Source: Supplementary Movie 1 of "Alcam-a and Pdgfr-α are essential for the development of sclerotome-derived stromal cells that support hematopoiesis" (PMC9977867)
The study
The authors use live imaging, gene knock-down and mutant proteins in zebrafish embryos to study how cells in the ventral part of the somites give rise to stromal cells that support blood stem cells, and which molecules are involved.

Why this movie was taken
It is part of the basic description of the ventral somite in normal embryos. It shows the caudal region of a live wild-type embryo by video-enhanced DIC/Nomarski microscopy: transmitted light, no fluorescent marker, so colours are not labels. Single panel; rostral appears to be left and dorsal up, as in the matching figure. S4, S5 and S6 are somite maturation stages (S1 is the newest somite; one forms about every 30 min). Black arrows were added by the authors at points of interest. One image every 10 s for 48 min; no printed clock is visible in the first or last frame. Scale bar (first frame) 20 µm. The exact age is not given for the movie; the matching figure is at 22 hpf.

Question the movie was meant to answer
How do the shape and arrangement of cells in the ventral part of caudal somites change, if at all, over these maturation stages?

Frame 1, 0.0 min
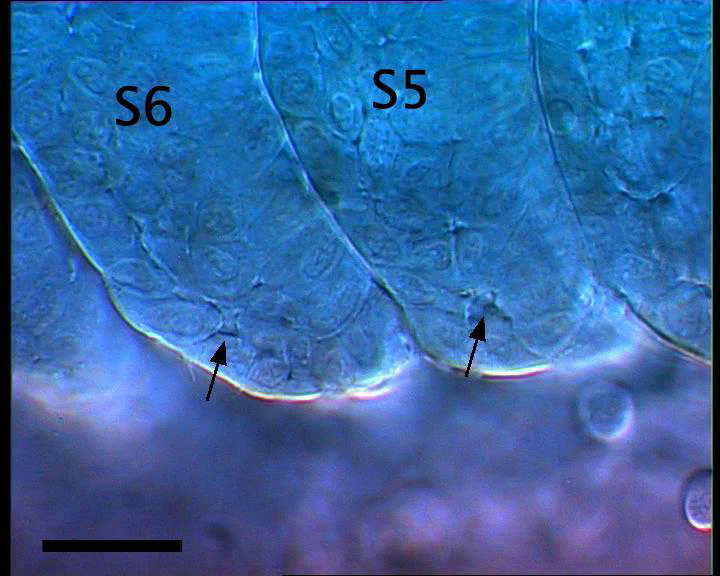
These are caudal somites, blocks of paraxial mesoderm that in fish mostly become muscle. In zebrafish, cells in the ventral part of each somite form sclerotome and, in the tail, stromal progenitors. From other work, these cells leave the somite and migrate ventrally to support the vein plexus where blood stem cells later lodge (PMC12425304). Somites form from front to back, so S6 is older than S5, and the partly visible one behind S5 should be S4. The movie asks whether ventral cells reorganise before any departure.

At the start, each somite is still a closed unit. Sharp intersomitic boundaries separate neighbours, and a smooth, convex ventral border, probably lined by basal matrix, faces the tissue below. Inside, cells with round to oval nuclei are packed closely, and no cell is clearly leaving. The arrows in S6 and S5 mark small angular spaces where several ventral cells meet, in S6 at the caudal tip of a large, elongated cell lining the border. The authors describe such a space as the central lumen that appears as ventral somite cells form a cluster, so cells in both somites have probably begun to gather around a shared centre; one frame cannot show when the lumen opened. Fine processes about 3–4 µm long project from S6's ventral border, probably filopodia and a sign of local protrusive activity. The rounded cells below lie outside the somites, and their identity is uncertain.

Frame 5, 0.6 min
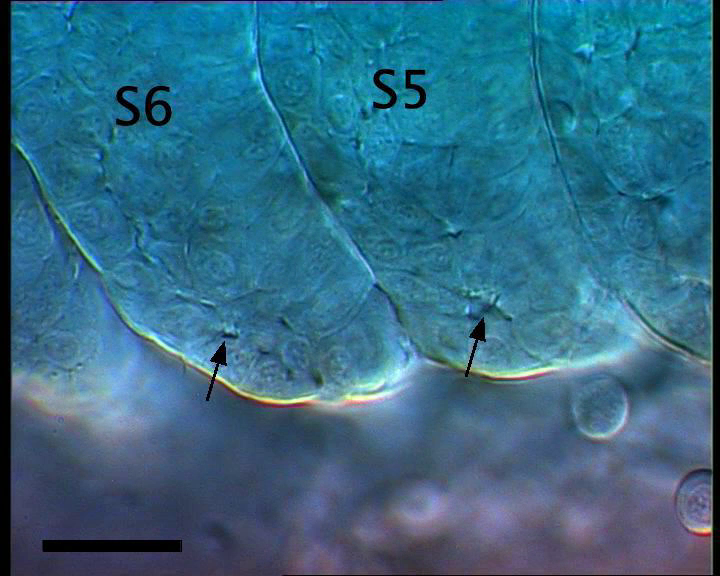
The somites stay intact over these 40 seconds: the boundaries between them and their convex ventral borders hold position, and no cell leaves. This is expected, since remodelling cell contacts usually takes minutes.

The marked lumens persist in both somites. The one in S5 now shows short dark branches running between neighbouring cells, and the one in S6 looks smaller and more compact. The plane of focus has shifted slightly, since several nuclei and the elongated cell in S6 have faded, so these shape differences may not be real opening or closing. Their survival through that shift does suggest spaces with some depth where cells meet, as expected of a lumen shared by several cells. The fine processes below S6 change shape from one image to the next and one remains at the end, which fits short-lived filopodia better than fixed matrix strands.

Outside, the two rounded cells move rostrally together by about 1 µm while the somites stay still. Their shared direction and smooth outlines suggest passive drift in a loosely filled space, although slow migration is possible.

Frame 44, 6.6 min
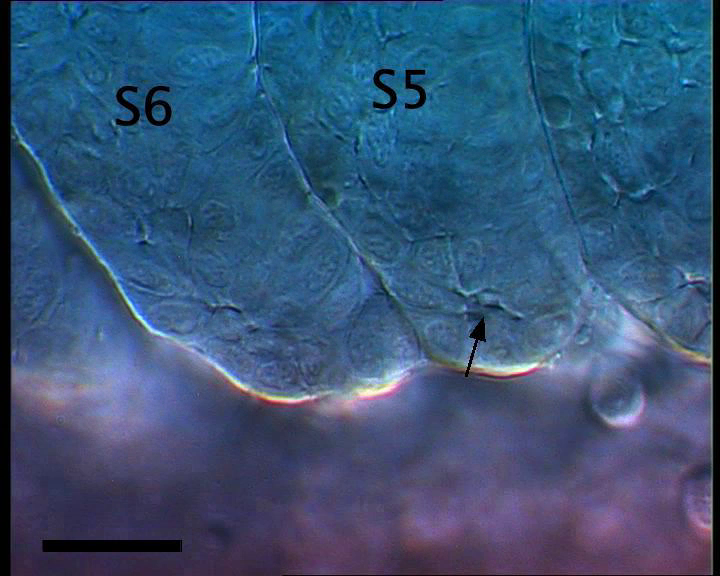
The ventral cells are rearranging their contacts and have begun to bleb within intact somites, with no departure yet. At S6's caudal-ventral corner a round protrusion about 3 µm wide swells out within about 10 s at 4.2 min and has collapsed into small lobes by 4.8 min; smaller bulges follow there, and one appears at S5's caudal border at 6.2–6.5 min. That speed fits blebs, in which pressure pushes out membrane briefly detached from the cortex.

In S6 the small marked lumen shrinks and is no longer distinct after about 2.6 min, while a neighbouring gap just dorsal to it stays visible. Local closure, as cells press back together, is plausible, although a focus change could also hide so small a space. In S5 the lumen persists, and over the last two minutes it changes from a compact gap into a longer slit that runs caudally between cells and joins a dorsal contact line. It now lies above a row of rounded, nucleated cells along the ventral border, which are probably the ventral side of the forming cluster.

The rounded cell outside has moved about 2–3 µm caudally, reversing its earlier direction, and its outline was briefly tapered. The reversal argues against steady rostral migration, but the shape change may mean it is not purely passive.

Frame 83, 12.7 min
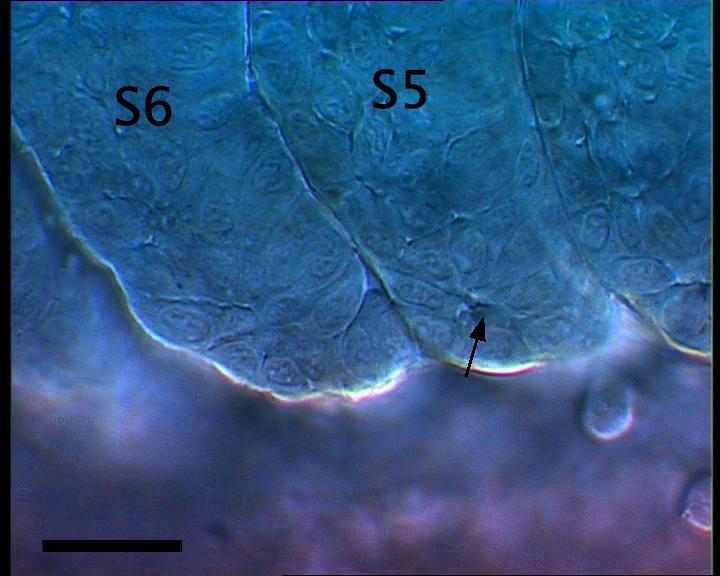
The ventral cells keep remodelling contacts reversibly, and blebbing becomes frequent. Round protrusions 3–3.5 µm across appear on both ventral borders at 7.6–7.7 min, then on S6 alone at 9.0 and 10.6 min, each gone within about a minute. That speed fits blebs, in which membrane briefly detached from the cortex is pushed out and actomyosin then pulls it back. They suggest locally contractile cells, but no cell body follows them out.

In S5 the slit loses its caudal extension and returns to a compact gap by about 9.6 min, so there is no progressive separation of the border cells from those above; the lumen's outline probably changes as cells shift around it. In S6 a wedge-shaped unit at the caudal-ventral corner is outlined by a curved contact line from about 8.6 min, with a small space at its dorsal tip. It encloses one large oval nucleus and probably a second rounded profile beside the boundary, so it is probably a small group of cells rather than one. A long contact line also appears above the more rostral border cells. Both may be ventral groups being set apart from the cells above, although a focus shift could also reveal existing contacts.

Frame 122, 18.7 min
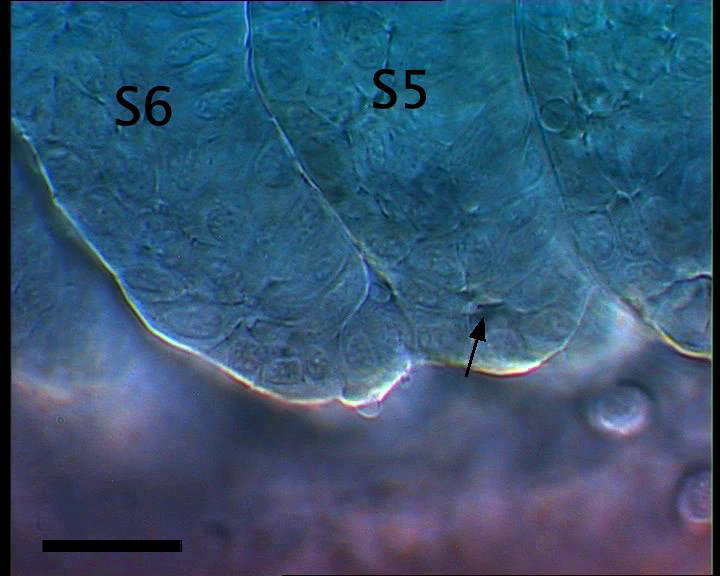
The ventral cells keep blebbing and adjusting their contacts, but still none leaves its somite. A small bleb appears on S6 at 12.8 min and is gone by about 13.3 min. Another bulges beside the caudal-ventral border of S5 at 16.7 min and is gone by about 17.4 min, while a smaller one shows at the S6–S5 junction around 17.0 min. At 18.7 min a bleb about 4 µm wide bulges from the caudal-ventral corner group of S6, next to a notch in the border where that group meets its rostral neighbour. Repeated brief blebs on both somites favour ongoing cortical contractility, and the notch may mark the edge of the group. Whether the newest bleb retracts is not yet known.

The marked lumen in S5 persists, and from 16.7 min a contact line again runs caudally from it above the border cells, consistent with reversible changes in its outline. S5's caudal border sharpens at the end, so focus has shifted and may account for part of this.

The outside cell alternates between round and dorsally tapered outlines, then looks flattened. This suggests an intermittent attachment toward the somite, though defocus could contribute.

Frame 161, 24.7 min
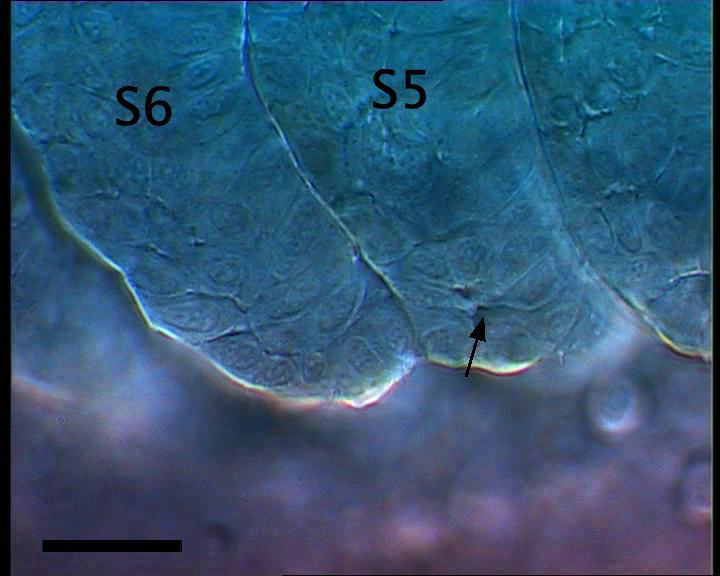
The ventral cells keep their somites closed while blebbing briefly and shifting contacts. The S6 bleb left open earlier has gone by about 19.1 min. Another, about 3.5 µm wide, sits farther caudally near the S6–S5 junction at 19.4–20.1 min, and fainter ones swell in the same place around 21.3 and 23.8 min, each subsiding within about a minute. S5 also blebs at its caudal-ventral corner at 19.8 min. Only a small point remains there by 20.7 min, followed by fine processes and a short spike at the end. These could be retraction remnants or small filopodia, but no cell body follows. The border notch beside S6's corner group has smoothed out, and two rounded, probably nucleated profiles lie side by side within the group, so it shows no sign of detaching.

The S5 lumen becomes branched around 21.6 min, and by the end a contact line runs caudally from it above the border cells. In S6, a long contact line again sits above the rostral border cells. Both somites may thus hold a ventral group with its own dorsal outline, though focus shifts also change which contacts show.

The outside cell briefly tapers ventrally, then rounds again, which weakens the idea of a somite-directed attachment.

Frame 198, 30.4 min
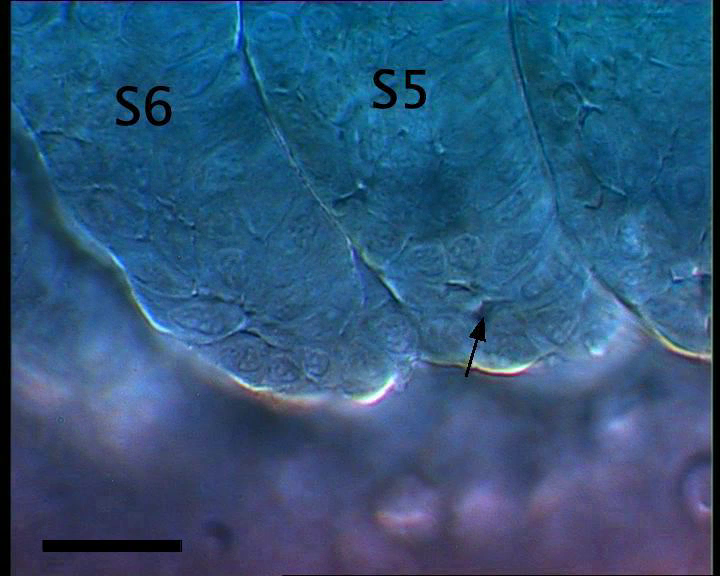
The S6 cells at the junction with S5 are blebbing repeatedly, but no cell has left. A round protrusion 3–4 µm wide appears at 26.2 min, breaks into lobes by 26.9 min and is gone soon after. A faint one follows about 29 min, and a larger one, 4–5 µm wide, at 29.5 min almost in the same place; it collapses to irregular lobes by 30.1 min. Recurrence at one corner suggests a locally weak cortex or border matrix, or a more contractile cell there; the images cannot separate these. S5 blebs too: at its caudal side a protrusion 3.5–5 µm across emerges at 29.8 min, is largest near 30.0 min and is already shrinking at 30.4 min, so both somites are active at once.

The S5 lumen changes its branching, appearing at times as two neighbouring slits, but persists, and its caudal contact line is less continuous by the end. In S6 the long contact line also shortens to a branched gap at the elongated cell's caudal tip, above rounded, nucleated cells. This argues against a steadily separating ventral layer and favours fluctuating contacts, although focus also shifts. The outside cell blurs, probably by leaving the focal plane.

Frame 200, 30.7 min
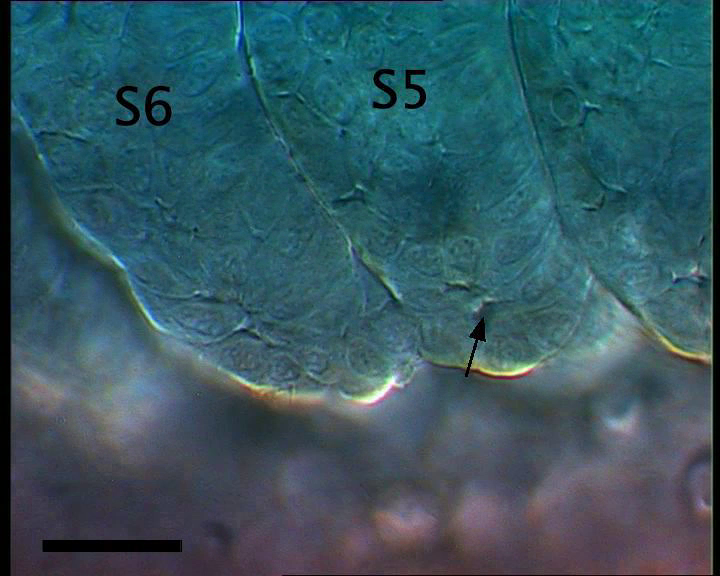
The S5 cells finish pulling back a bleb during these 20 seconds, while both somites stay closed and no cell rearranges. The protrusion at S5's caudal side, already small at 30.4 min, is a mere spot at 30.6 min and almost gone at 30.7 min. It dwindles step by step while neighbouring cells change only gradually in sharpness, so retraction is a better explanation than loss of focus, as expected when actomyosin re-forms beneath bleb membrane.

The lumen in S5 and the branched gap in S6 keep their positions, so these contacts are stable over seconds even though they fluctuate over minutes. At the S6–S5 junction, small irregular lobes remain beside the rounded cell, consistent with continued surface activity there, but no cell body moves out. The focus does drift slightly: the row of nuclei in S6 softens and a rounded object outside, below S5, looks a little sharper without clearly moving.

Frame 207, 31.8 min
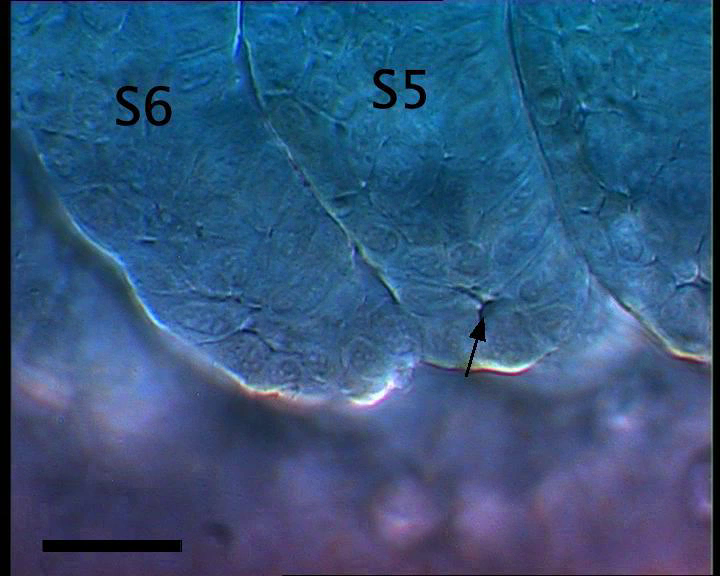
The ventral cells keep their contacts and both somites stay closed; most of what differs here comes from viewing them at another depth. Between 31.0 and 31.2 min the row of nuclei in S6, the S5 lumen and the rounded object outside all change sharpness together, too fast and too widely for cell rearrangement.

At this new depth the S5 lumen appears as a compact, three-cornered gap with a thin contact line running rostrally, so it probably extends through several micrometres where cells meet. A similar branched gap persists in the next caudal somite, presumably S4, above a rounded border cell. This layout therefore seems to exist already at that younger stage.

Small bumps show at S5's caudal-ventral edge at 31.2–31.3 min, just as focus shifts, then fade by 31.5 min without another jump in focus; minor blebbing there is likely, although their onset cannot be timed. At the S6–S5 junction the lobes persist beside the rounded cell, which stays in place.

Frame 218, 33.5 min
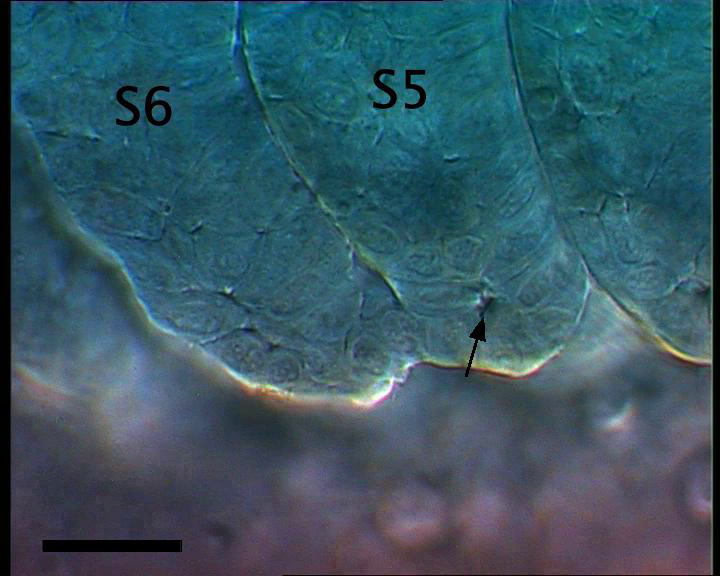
The ventral cells keep both somites closed, with no departure, and part of what differs again comes from a changing depth of view. S5's caudal border sharpens into a smooth, continuous edge, the nuclei in S6 become clearer and rounded objects outside sharpen together. The S5 lumen now looks like a small, upright gap without its distinct rostral line, which may be narrowing or just another section through it. The branched gap in presumptive S4 persists.

In S6, the caudal wedge-shaped group is outlined again, its narrow end pointing toward the intersomitic boundary. It has therefore probably kept its place since it was first noticed, which argues against steady detachment.

Surface activity continues on both somites. A soft, slightly out-of-focus bleb swells at the S6–S5 junction at 32.1 min and is gone by 32.6 min, and the lobed edge there later becomes finely jagged. Tiny protrusions appear beside S5's caudal-ventral border around 32.7–32.9 min and are gone by 33.5 min, while that border stays visible. This modestly supports brief blebbing there, although focus could contribute.

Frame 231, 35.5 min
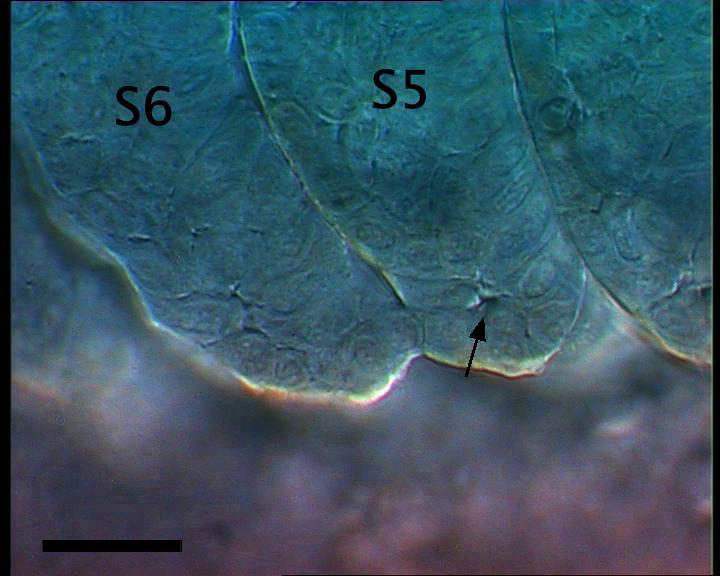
The S5 ventral cells give another clear single bleb, smaller than the largest seen on S6, and both somites remain closed. At S5's caudal-ventral corner a smooth, round protrusion about 3 µm wide is absent at 34.9 min, just emerging at 35.0 min, full at 35.2–35.3 min and reduced to a small point at 35.5 min. The adjoining border stays sharp throughout, so a focus change is an unlikely explanation here. Expansion and retraction within about 40 s fit pressure-driven blebbing followed by actomyosin pulling the membrane back.

At the S6–S5 junction, the jagged edge smooths by about 34.6 min and stays smooth, so surface activity there has probably paused, although a small focus jump at 34.3 min could contribute.

Deeper in, the S5 lumen and the S6 gap both look star-shaped, with thin branches between neighbouring cells, while rounded, nucleated cells become clearer beside the S5 lumen. Objects outside blur at the same time, so this is partly a new depth, not proof of opening. The star shape is what a cluster of cells meeting around a central lumen would show, and no cell separates from it.

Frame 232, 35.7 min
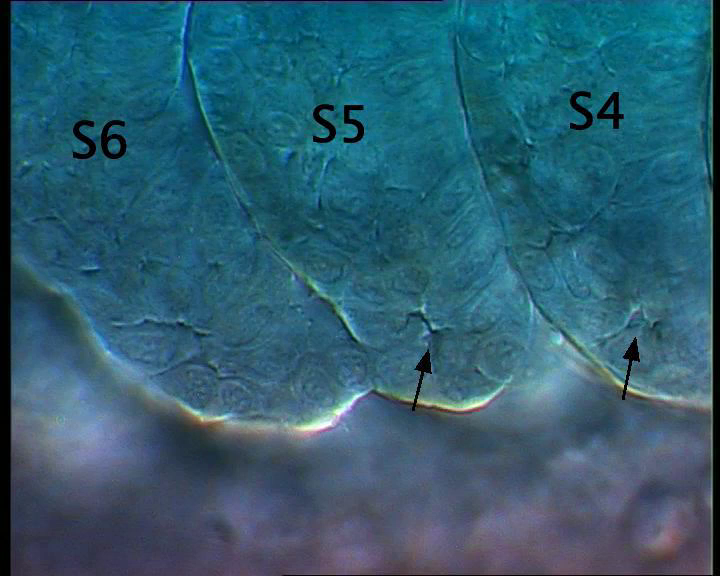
The ventral cells probably did not rearrange in these roughly 10 seconds. All three somites move together by about 9 µm because the field was re-centred, and the depth of view changes too.

The re-centring brings S4 into fuller view, and its label confirms the earlier guess about its identity. S4's marked gap is branched and sits just above the rounded cells of its ventral border, as in S5. Ventral cells therefore already meet around such gaps in a somite roughly 30 minutes younger, so the gaps do not first appear at S5 or S6. The authors mark this one too as a cluster's central lumen, which would mean that clustering has begun by S4.

At this depth the S5 lumen is a thin, branched seam rather than a broad star. In S6 a long, crooked contact line again lies above the rostral border cells, with another line closer to the border. A more extended ventral cleft in the oldest somite would fit progressive separation of a ventral cluster, but the refocus could also reveal existing contacts. All three ventral borders remain closed where visible.

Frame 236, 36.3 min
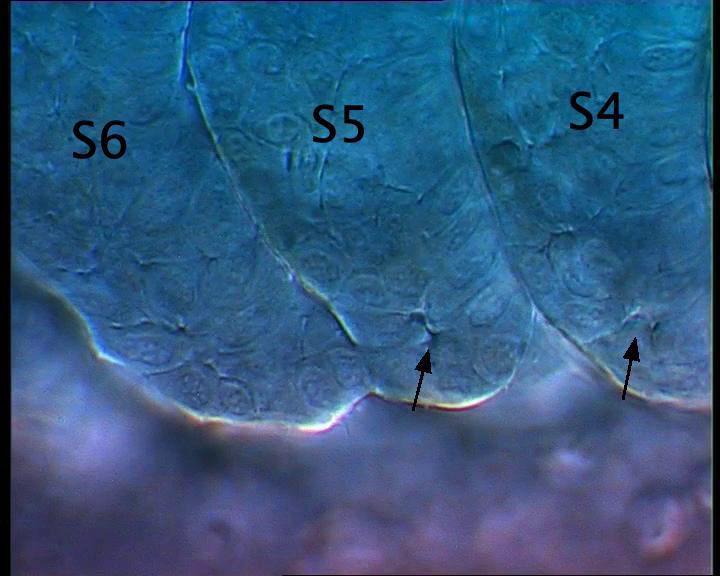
The ventral cells keep all three somites closed, and their main contacts hold through these 40 seconds. As the depth of view shifts, S5's caudal-ventral border resolves into a smooth, continuous curve up to the S5–S4 boundary, so the earlier break there was optical, not an opening through which cells might leave.

In S5, a contact line now runs rostrally from the cleft toward the S6 boundary. In S4, a similar line slopes from the gap toward the S5 boundary. Both lie above rounded border cells, so these cells may form a ventral group with a distinct dorsal interface, already present at S4. S6's long line breaks into shorter pieces, which weakens the idea that the oldest somite has a more extended cleft.

At the S6–S5 junction, a tiny rounded protrusion shows around 35.8–36.0 min, then only fine processes remain. Surface activity has probably resumed there, possibly as a small bleb, though focus could contribute.

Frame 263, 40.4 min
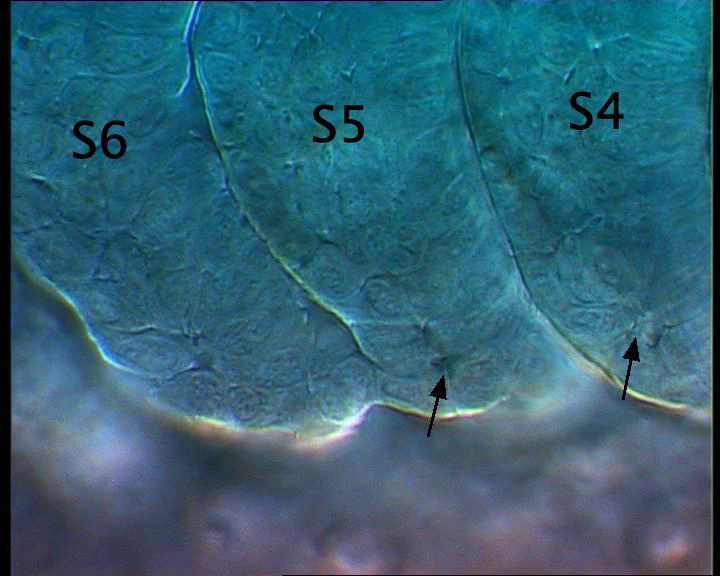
The ventral cells keep all three somites closed while the S5 cleft shows a second, more ventral gap; most of this change comes with an abrupt shift in depth by 37.0 min. At the new depth, S5's caudal-ventral border blurs and an elongated profile, a cell or nucleus, briefly points toward the arrowed gap. From 38.3 min two gaps stay visible, joined by a short oblique contact, while a thin line runs rostrally from the upper one toward S6. The cleft is therefore probably a branching, three-dimensional space between several cells, so some of the opening and closing reported earlier may have been different sections through it.

In S6, the elongated border cell is again outlined below a star-shaped junction, with contact lines converging near its caudal tip. It has probably stayed in place throughout, arguing against departure. S4's gap also persists.

A small bright spot beside S5's blurred border at 37.0 min is gone by 37.7 min; a bleb is possible, but defocus makes this weak evidence.

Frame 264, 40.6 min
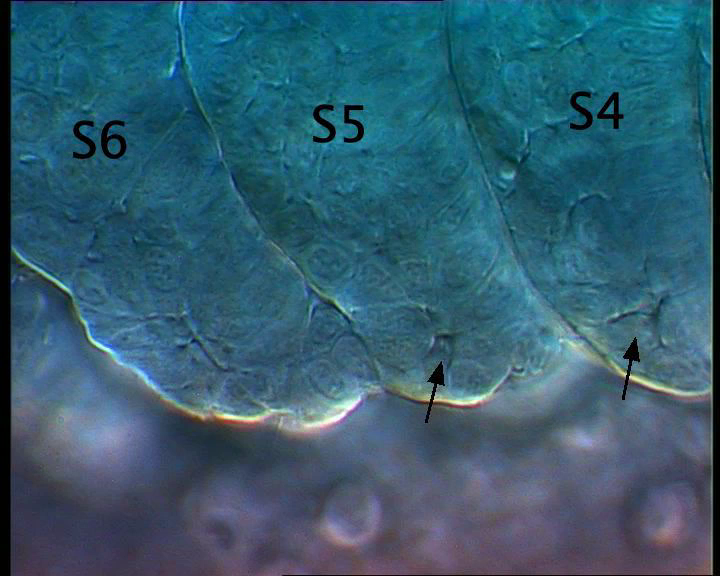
The ventral cells probably did not rearrange in these roughly 10 seconds: all three somites shift together by a few micrometres as the field is re-centred, and a new depth comes into focus. Their cell bodies remain inside the somites.

This section shows better how the cells fit around the gaps. In S5 the arrowed lumen is an angular space, with thin contacts running from it toward the ventral border between neighbouring border cells. In S4 the gap is broad and branched, and S6 has a star-shaped junction with a long caudal branch. Ventral cells at all three stages therefore meet around a shared space, the layout expected of a cluster with a central lumen and reminiscent of an epithelium. S4's large gap further weakens the idea that these spaces widen steadily with age.

S5's caudal-ventral corner, blurred before, now shows a notch and small, uneven lobes. They fit the blebbing seen there earlier, but their onset was hidden by defocus.

